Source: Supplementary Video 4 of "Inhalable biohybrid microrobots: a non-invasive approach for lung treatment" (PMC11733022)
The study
The authors use the single-celled green alga Micromonas pusilla (body about 1.2 µm, one flagellum), which they call an "algae robot", as a swimming drug carrier. They aerosolize it with a jet nebulizer and test it for delivery to mouse lungs.

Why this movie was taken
It is part of the choice of nebulizer settings. Algae in PBS were loaded at 10^7, 10^8, 10^9 or 10^10 per mL and aerosolized, with the air flow apparently held at 4 L/min as in the matching figure; the aerosol was collected in simulated lung fluid at 22 °C. Red is the alga's own chlorophyll autofluorescence (Cy5 channel); no dye is mentioned for these recordings. Brightfield was also recorded, so the view may be a merge. Clips seem to play one after another under printed labels, from "Before nebulization" to "Post nebulization, loading: 1 × 10^10 ml-1"; the order of the clips between is inferred. The opening frame is black apart from the label and scale bar. Scale bar 20 µm. Frame interval and playback speed are not stated.

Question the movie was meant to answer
How do the algae move before and after nebulization, and does their movement depend on the loading concentration?

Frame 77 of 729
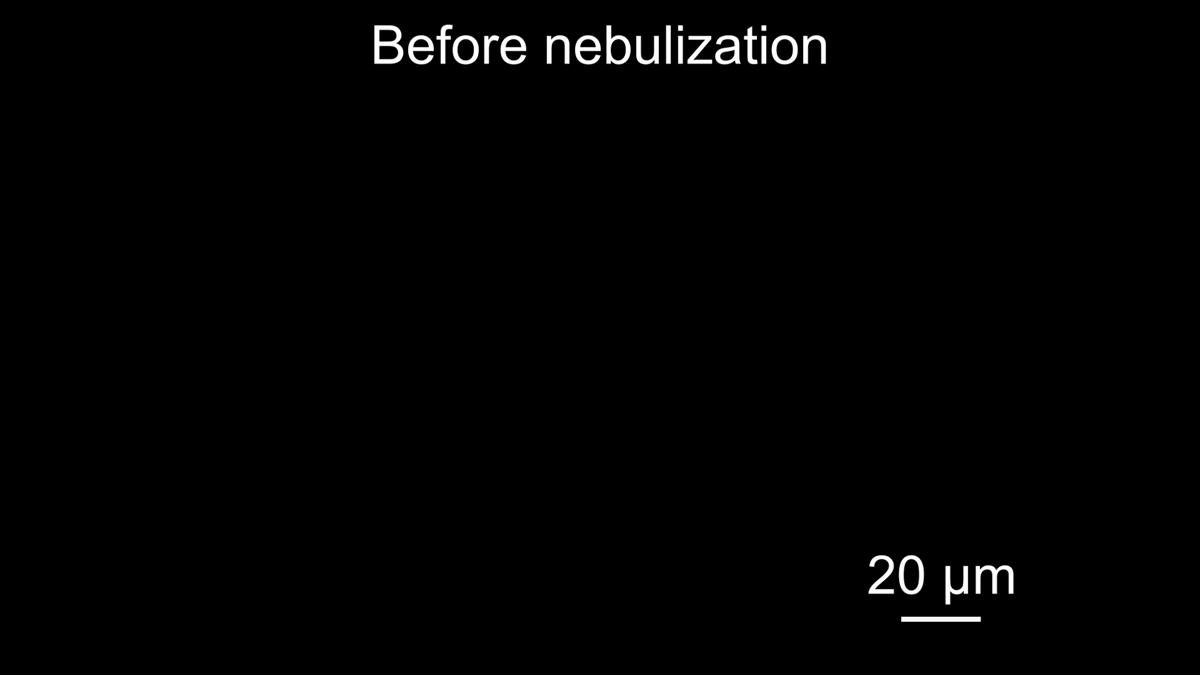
*Micromonas pusilla* is a very small green alga, about 1.2 µm across. Each cell carries one flagellum and, as known from other work, a single chloroplast and mitochondrion and no cell wall. Dynein motors bend the flagellum using ATP, and because viscosity dominates at this size, a cell stops almost at once when its flagellum does. Directed travel therefore reports a working motor and energy supply, whereas a cell that has lost its flagellum or its ATP should only jiggle by Brownian motion or drift with the fluid. Chlorophyll autofluorescence marks each cell, but it shows pigment rather than viability, so movement is the better test of function.

Jet nebulization shears the suspension into droplets, which could probably tear off flagella or rupture these naked cells. Loading might matter through crowding, collisions or clumping: a 5 µm droplet would hold on average about 0.7 cells at 10^10 per mL, but fewer than one in a thousand droplets would hold a cell at 10^7.

This is the un-nebulized reference, yet no cell or chlorophyll signal can be seen, even close up. The blank field is probably a title frame, so it says nothing about whether the algae are absent, dead or still; their baseline swimming has yet to be shown.

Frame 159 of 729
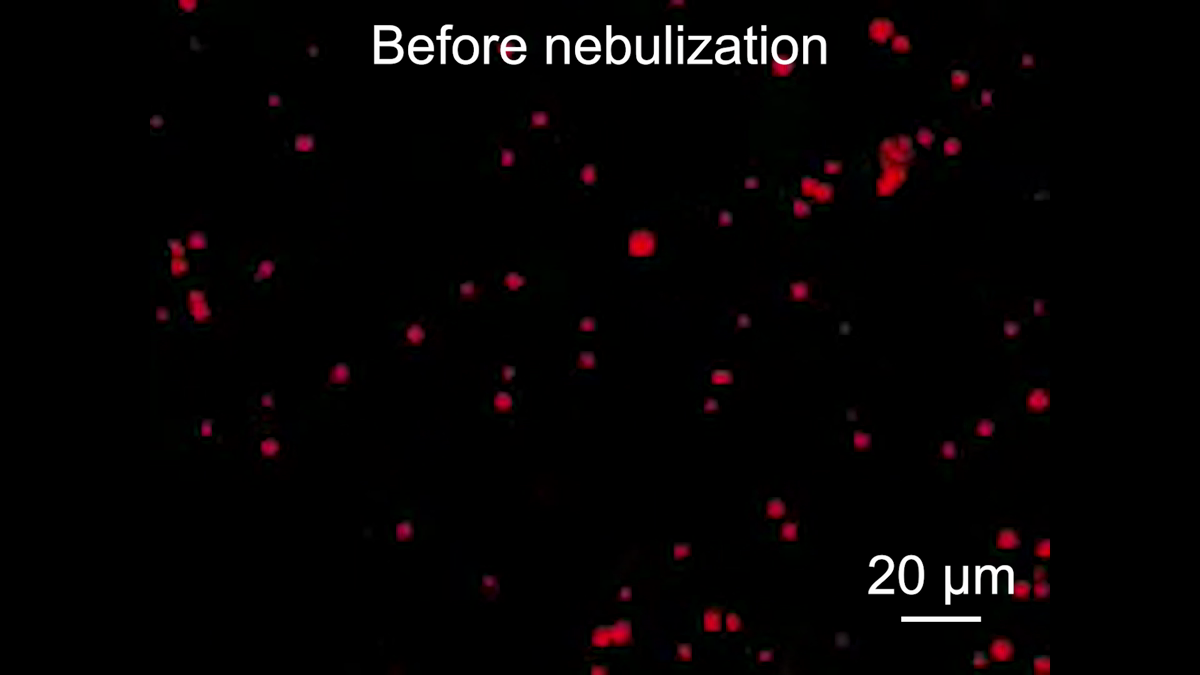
The un-nebulized algae are swimming. About three quarters of the chlorophyll-bearing cells that can be followed from frame to frame travel, at roughly 4 µm every two frames. Many trace tight closed circles about 9 µm across, and every full circle runs clockwise in the view. Neighbours share no heading, and about eight cells keep their places, so neither a common current nor a shifting view carries them. A working flagellum in each cell is the best explanation, although none is resolved. Circling with a single handedness suggests chiral swimmers close to a surface: in bacteria, *E. coli* circles clockwise beside a solid wall because body and flagella counter-rotate (PMC4438609). Whether the same mechanics apply to *Micromonas* is a guess.

Other cells take straighter routes, probably farther from the surface. Large bright bodies, probably several cells touching or overlapping, also travel in different directions: a loose group left of centre moves toward the lower margin, one body runs about 70 µm toward the lower right, and another sets off from the upper right toward the lower left. Close groups therefore exist before nebulization, so later ones cannot simply be blamed on it. The earlier blank field was indeed only a title.

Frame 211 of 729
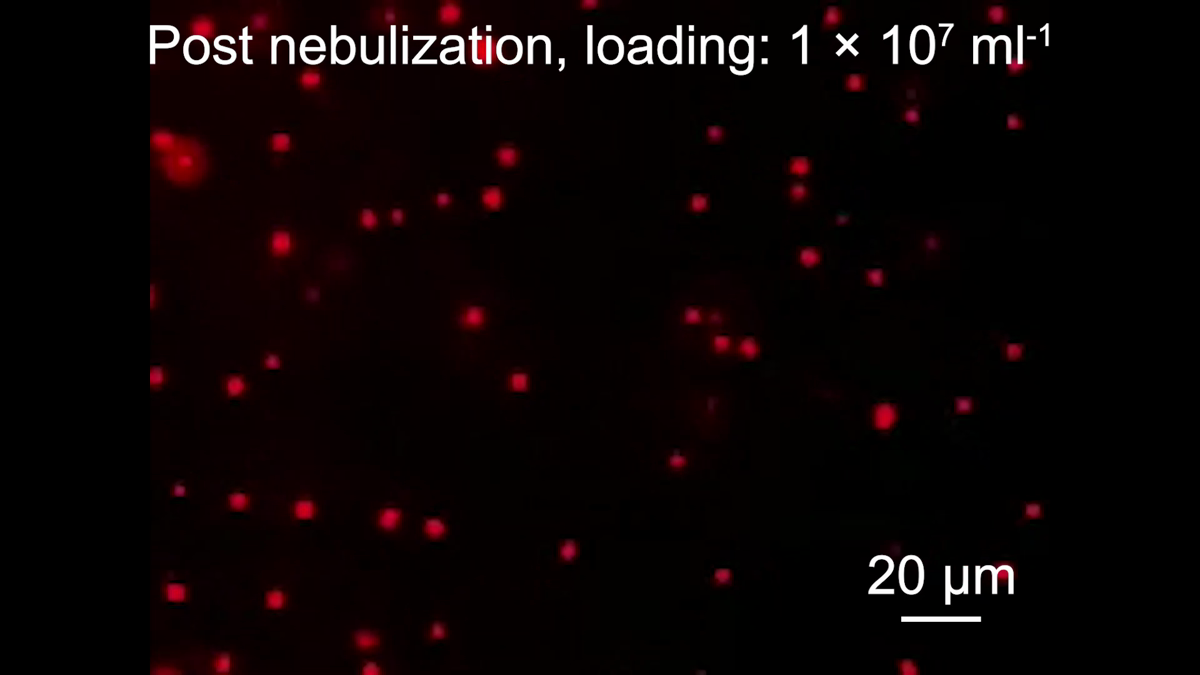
The un-nebulized algae keep swimming until their clip ends, with the same pace and the same clockwise circles, about 8 µm across. Long straight routes cross this circling crowd in different directions: one large chlorophyll-bearing body continues past the centre toward the lower left, while another starts near the right side and climbs about 90 µm to the upper left, covering 18 to 20 µm every six frames. About nine single cells hold their places. Circling and opposing straight runs side by side cannot come from one current, so flagellar swimming is the main driver, though local flow could still carry some cells.

The sample is now the nebulized one at 10^7 per mL. Many algae have come through as discrete, pigmented bodies, so jet shear has not ruptured all of these wall-less cells. Most sit apart, with one bright group at the left edge. The haze and soft haloes are probably cells out of focus, though leaked pigment is possible. A single view cannot show whether their flagella still work.

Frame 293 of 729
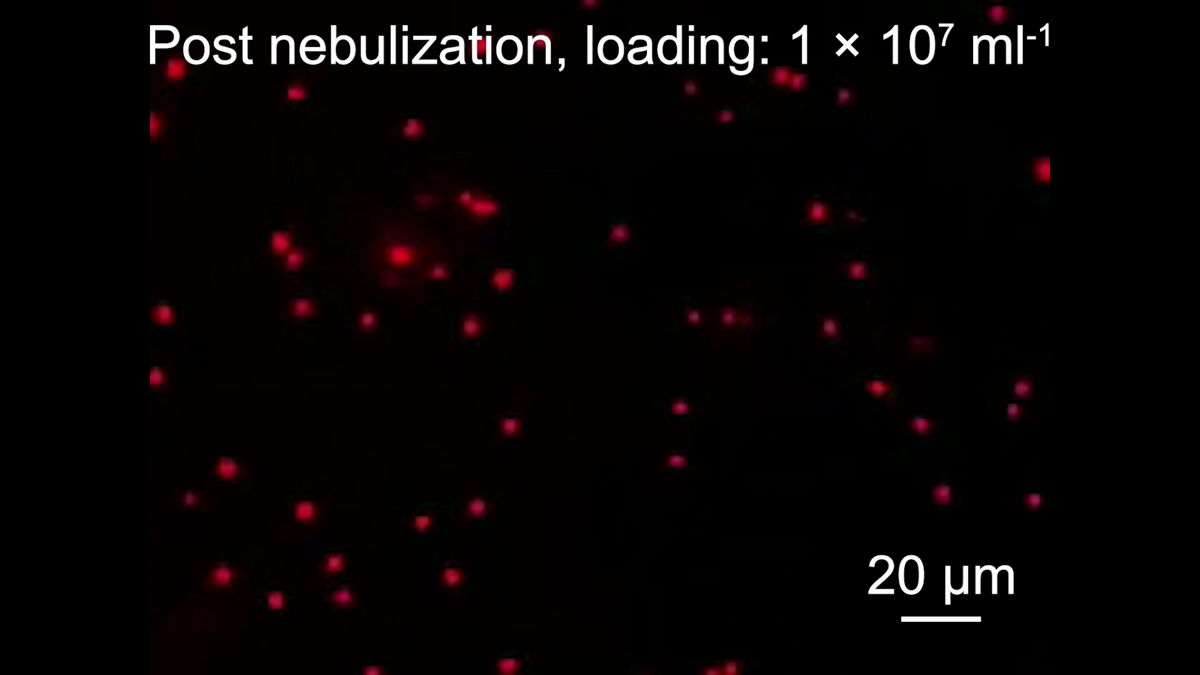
Nebulized algae loaded at 10^7 per mL swim much like the un-nebulized ones: about three quarters of the cells that can be followed travel, by about 4.3 µm every two frames, and over twenty trace full circles about 8 µm across, all clockwise. About eight cells, including one in the upper left and one just below centre, stay fixed, probably stuck to the glass or no longer beating, and they rule out a shifting view. Because the circling pattern is intact and neighbours do not move together, many cells must have kept a flagellum, working dynein and ATP through the jet. Brownian motion would take minutes to carry such a cell 20 µm and would not close circles. The steps cannot be turned into a true speed while playback speed is unknown.

Large bright bodies and close groups appear, then disappear or disperse within a few frames, which fits passing or overlapping cells better than lasting adhesion. The haloes are equally transient, favouring cells crossing the focal plane over leaked pigment.

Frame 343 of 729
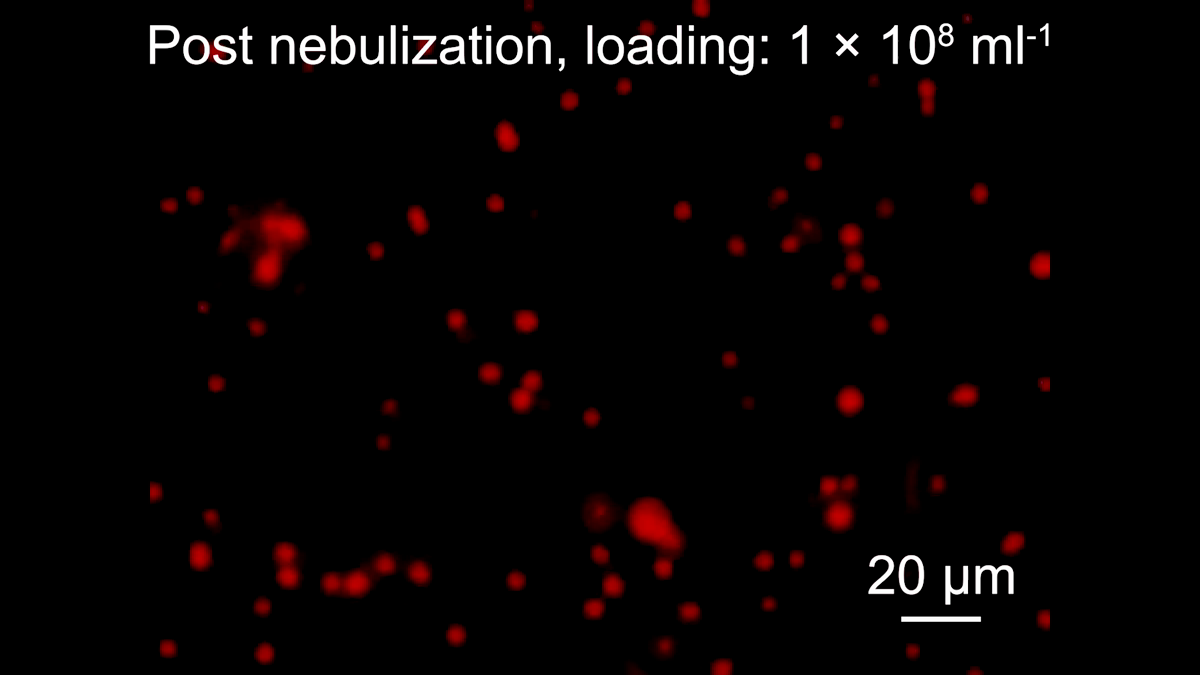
The nebulized algae loaded at 10^7 per mL keep circling and crossing the view until their clip ends, again clockwise in circles of about 8 µm. Four cells approach from different sides, meet in one tight group left of centre, and swim apart on separate paths within about six frames, so close contact did not bind them. About seven cells stay fixed, consistent with attachment or lost motility.

The sample is now the 10^8 per mL loading, where many algae also emerge as discrete, pigmented bodies. Cells in view rise less than twofold for a tenfold higher loading, so the field does not report dose directly; collection, dilution or choice of view may intervene. Two larger bright masses, one about 20 µm across, could be aggregates or overlapping cells. At this loading a 5 µm droplet would hold on average under 0.01 cells, so a mass this size probably formed after collection, if it is a real clump. Different contrast prevents comparing pigment per cell, and one view cannot yet show whether these algae swim.

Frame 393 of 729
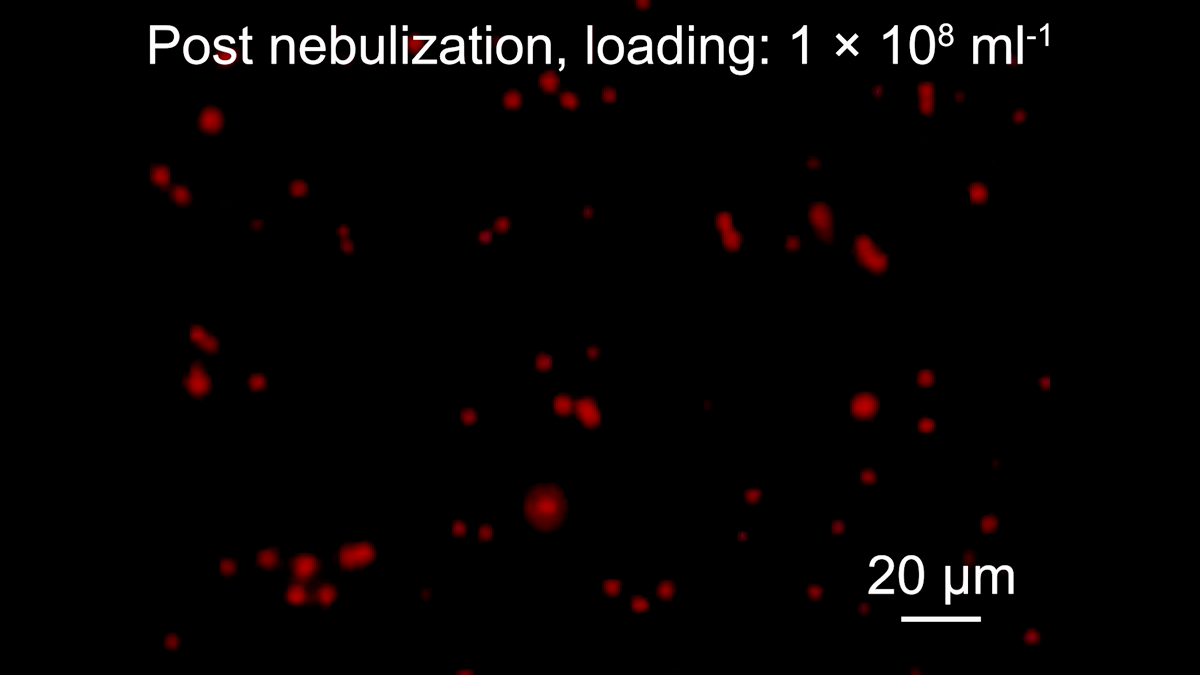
Algae loaded at 10^8 per mL also swim after nebulization, with steps of about 4 µm every two frames and clockwise circles about 10 µm across, close to the un-nebulized pattern. One bright body, either a cell or a small clump, takes the clearest straight route: it enters at the left margin and runs to below centre, covering about 110 µm at nearly 7 µm every two frames, faster than most single cells. Its growing halo suggests it also left the focal plane. Large bodies in this clip generally turn less than small ones, which would fit swimmers farther from the surface. Neighbours do not share the shift, and the doublet at the upper right stays put, so flagellar swimming is more likely than bulk flow, although flow at another depth could carry it.

Another bright body, right of centre, creeps only about 4 µm, probably loosely attached or without a working flagellum.

The large upper-left mass loosens into separate cells within about a dozen frames, and the lower one does not stay. This weakens my suggestion of aggregation after collection; loose contact or overlapping swimmers fits better.

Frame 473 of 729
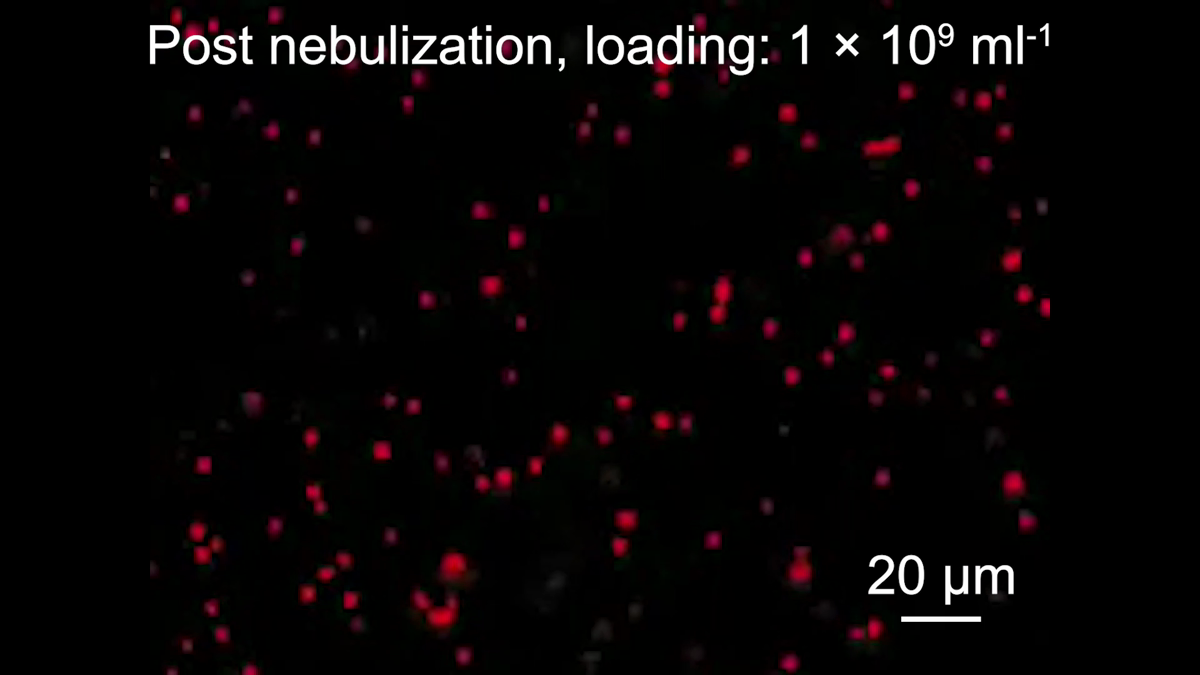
The algae loaded at 10^8 per mL keep swimming until their clip ends, still at about 4 µm every two frames and in clockwise circles about 9 µm across, while the upper-right doublet stays fixed. The slow body right of centre creeps about 9 µm further along the same heading. Such steady creep suggests slow local drift or weak propulsion rather than aimless Brownian jiggling, so local flow cannot be dismissed for the slowest bodies. A cluster gathers at the lower left and loosens again, so no lasting bond is evident.

The sample is now the 10^9 per mL loading. Roughly twice as many pigmented bodies fill the view, mostly separate, so many cells again came through intact. A 5 µm droplet would hold about 0.07 cells on average, so most probably travelled singly. Faint grey bodies are more numerous here, but similar ones were present before nebulization, so they are not by themselves a sign of jet damage; they could be defocused cells, debris or cells with little pigment. Motility at this loading is not yet shown.

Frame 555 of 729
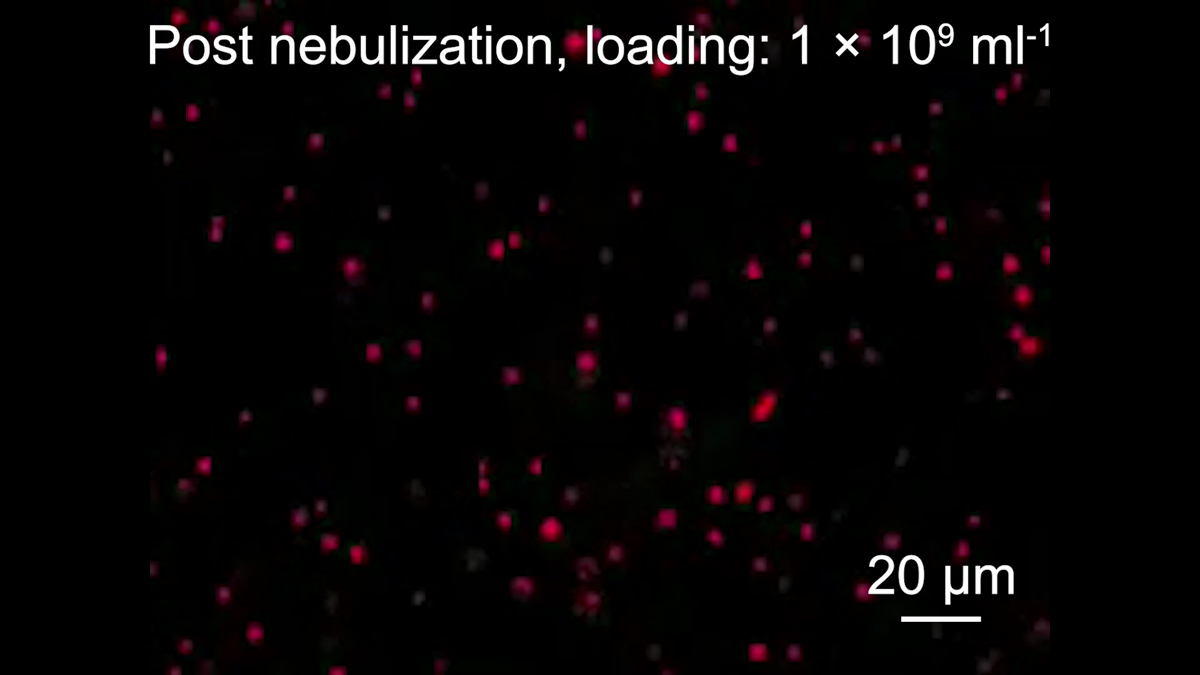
Nebulized algae loaded at 10^9 per mL swim, but their motion looks weaker than before. Cells that travel cover only about 2.2 µm every two frames, roughly half the step seen before nebulization and at 10^7 and 10^8. Nearly half of the cells that can be followed barely move, and about 25 hold their places throughout. Tight circling is also rarer: the full circles are still clockwise, but mostly wider, about 14 µm across. Weaker flagellar beating, cells lying at another height above the surface, or more cells adhering could explain this. Slower playback of this clip could shrink the steps, but it would not by itself widen the circles or make circling rarer. A loading effect therefore becomes possible, though one clip cannot show that loading is the cause.

One large bright body at the lower left travels about 25 µm toward the centre, at first 5 to 7 µm between views, then nearly stops. Fixed neighbours do not follow it, so it probably swam weakly or drifted locally before touching the surface.

Two fixed cells right of centre fade toward grey without moving. Bleaching of their chlorophyll or slight defocus could explain this, so some of the grey bodies I noted earlier are probably weakly fluorescing algae rather than debris.

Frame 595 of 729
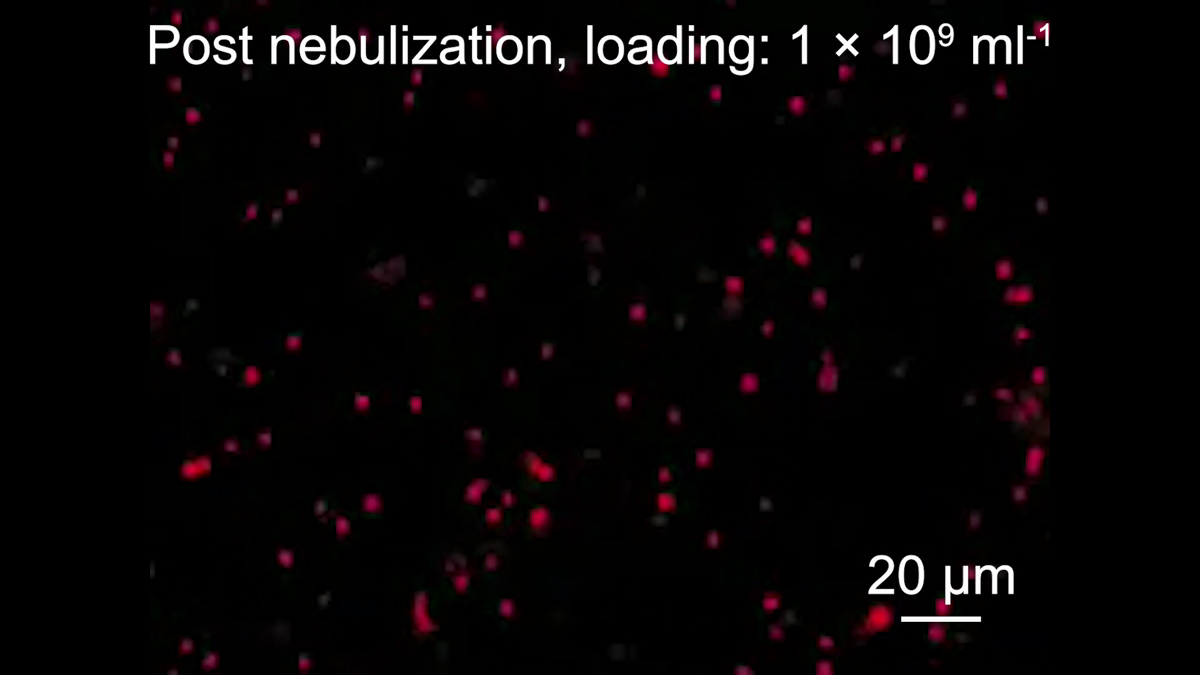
Algae loaded at 10^9 per mL keep moving at about 2.2 µm every two frames, still roughly half the earlier pace, and half of the followed cells barely move. About thirty stay fixed, including a pair at the upper right, consistent with attachment or lost motility. Paths are mostly open, gentle arcs rather than tight circles, and neighbours do not share headings, so flagellar swimming remains the best explanation for the travelling cells.

In contrast, a mottled, weakly fluorescing body near the centre glides smoothly toward the upper margin for about 35 to 40 µm, its steps shortening as it goes. It may be a defocused cell, a loose clump or debris carried by slow flow at another depth. Averaged over all travelling cells, the shared drift is also toward the upper right, but it amounts to only about a tenth of a typical step, so flow adds little to most cells.

The large body that had nearly stopped creeps only about 4 µm toward the upper left, and a smaller neighbour shifts left with it, so weak attachment or local drift fits better than vigorous swimming.

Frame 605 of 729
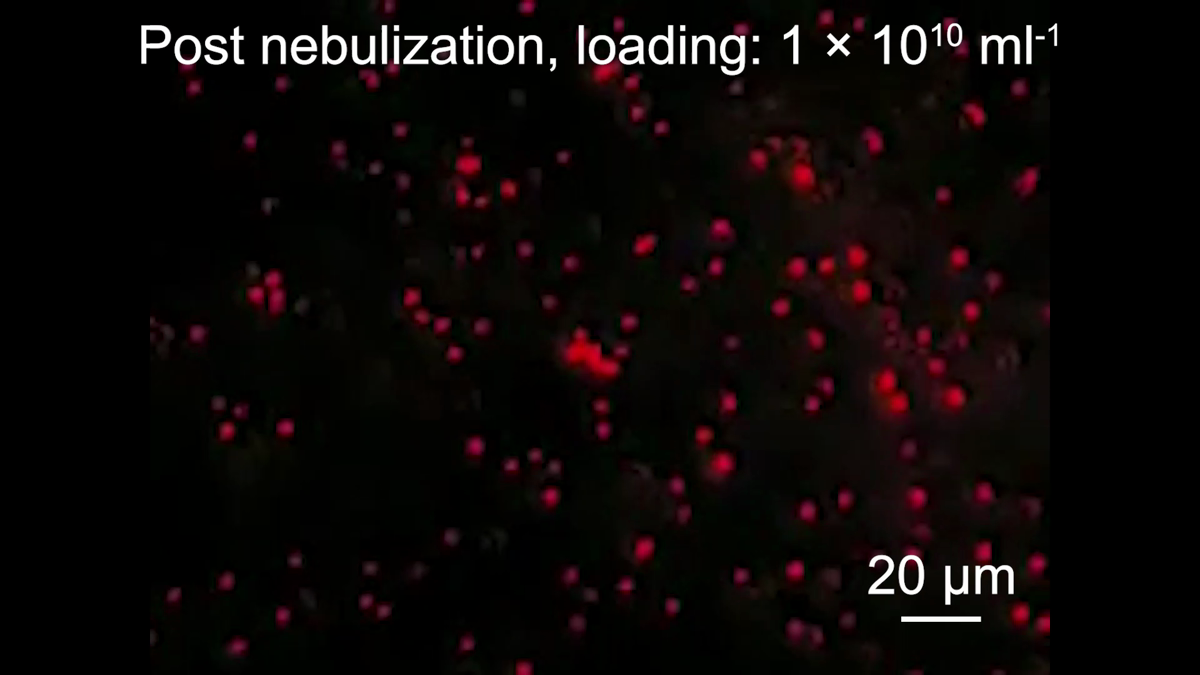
The sample is now the highest loading, 10^10 per mL, so the new arrangement reflects a different recording rather than cell movement. Well over a hundred chlorophyll-bearing cells fill the view, mostly as discrete bodies, so many naked cells again came through the jet intact. They outnumber those at 10^9 only modestly despite the tenfold higher loading, again suggesting that collection, dilution or choice of view sets the density here.

Sharing a droplet becomes likely only at this loading: if cells distribute at random, about three in ten occupied 5 µm droplets would hold two or more. A bright mass near the centre, about 13 µm long, and several close pairs could be cells that were packed together, but earlier groups proved transient, so overlap remains possible. The faint haze at the right is probably defocused cells, though pigment leaked from ruptured ones cannot be excluded. Motility at this loading is not yet shown.

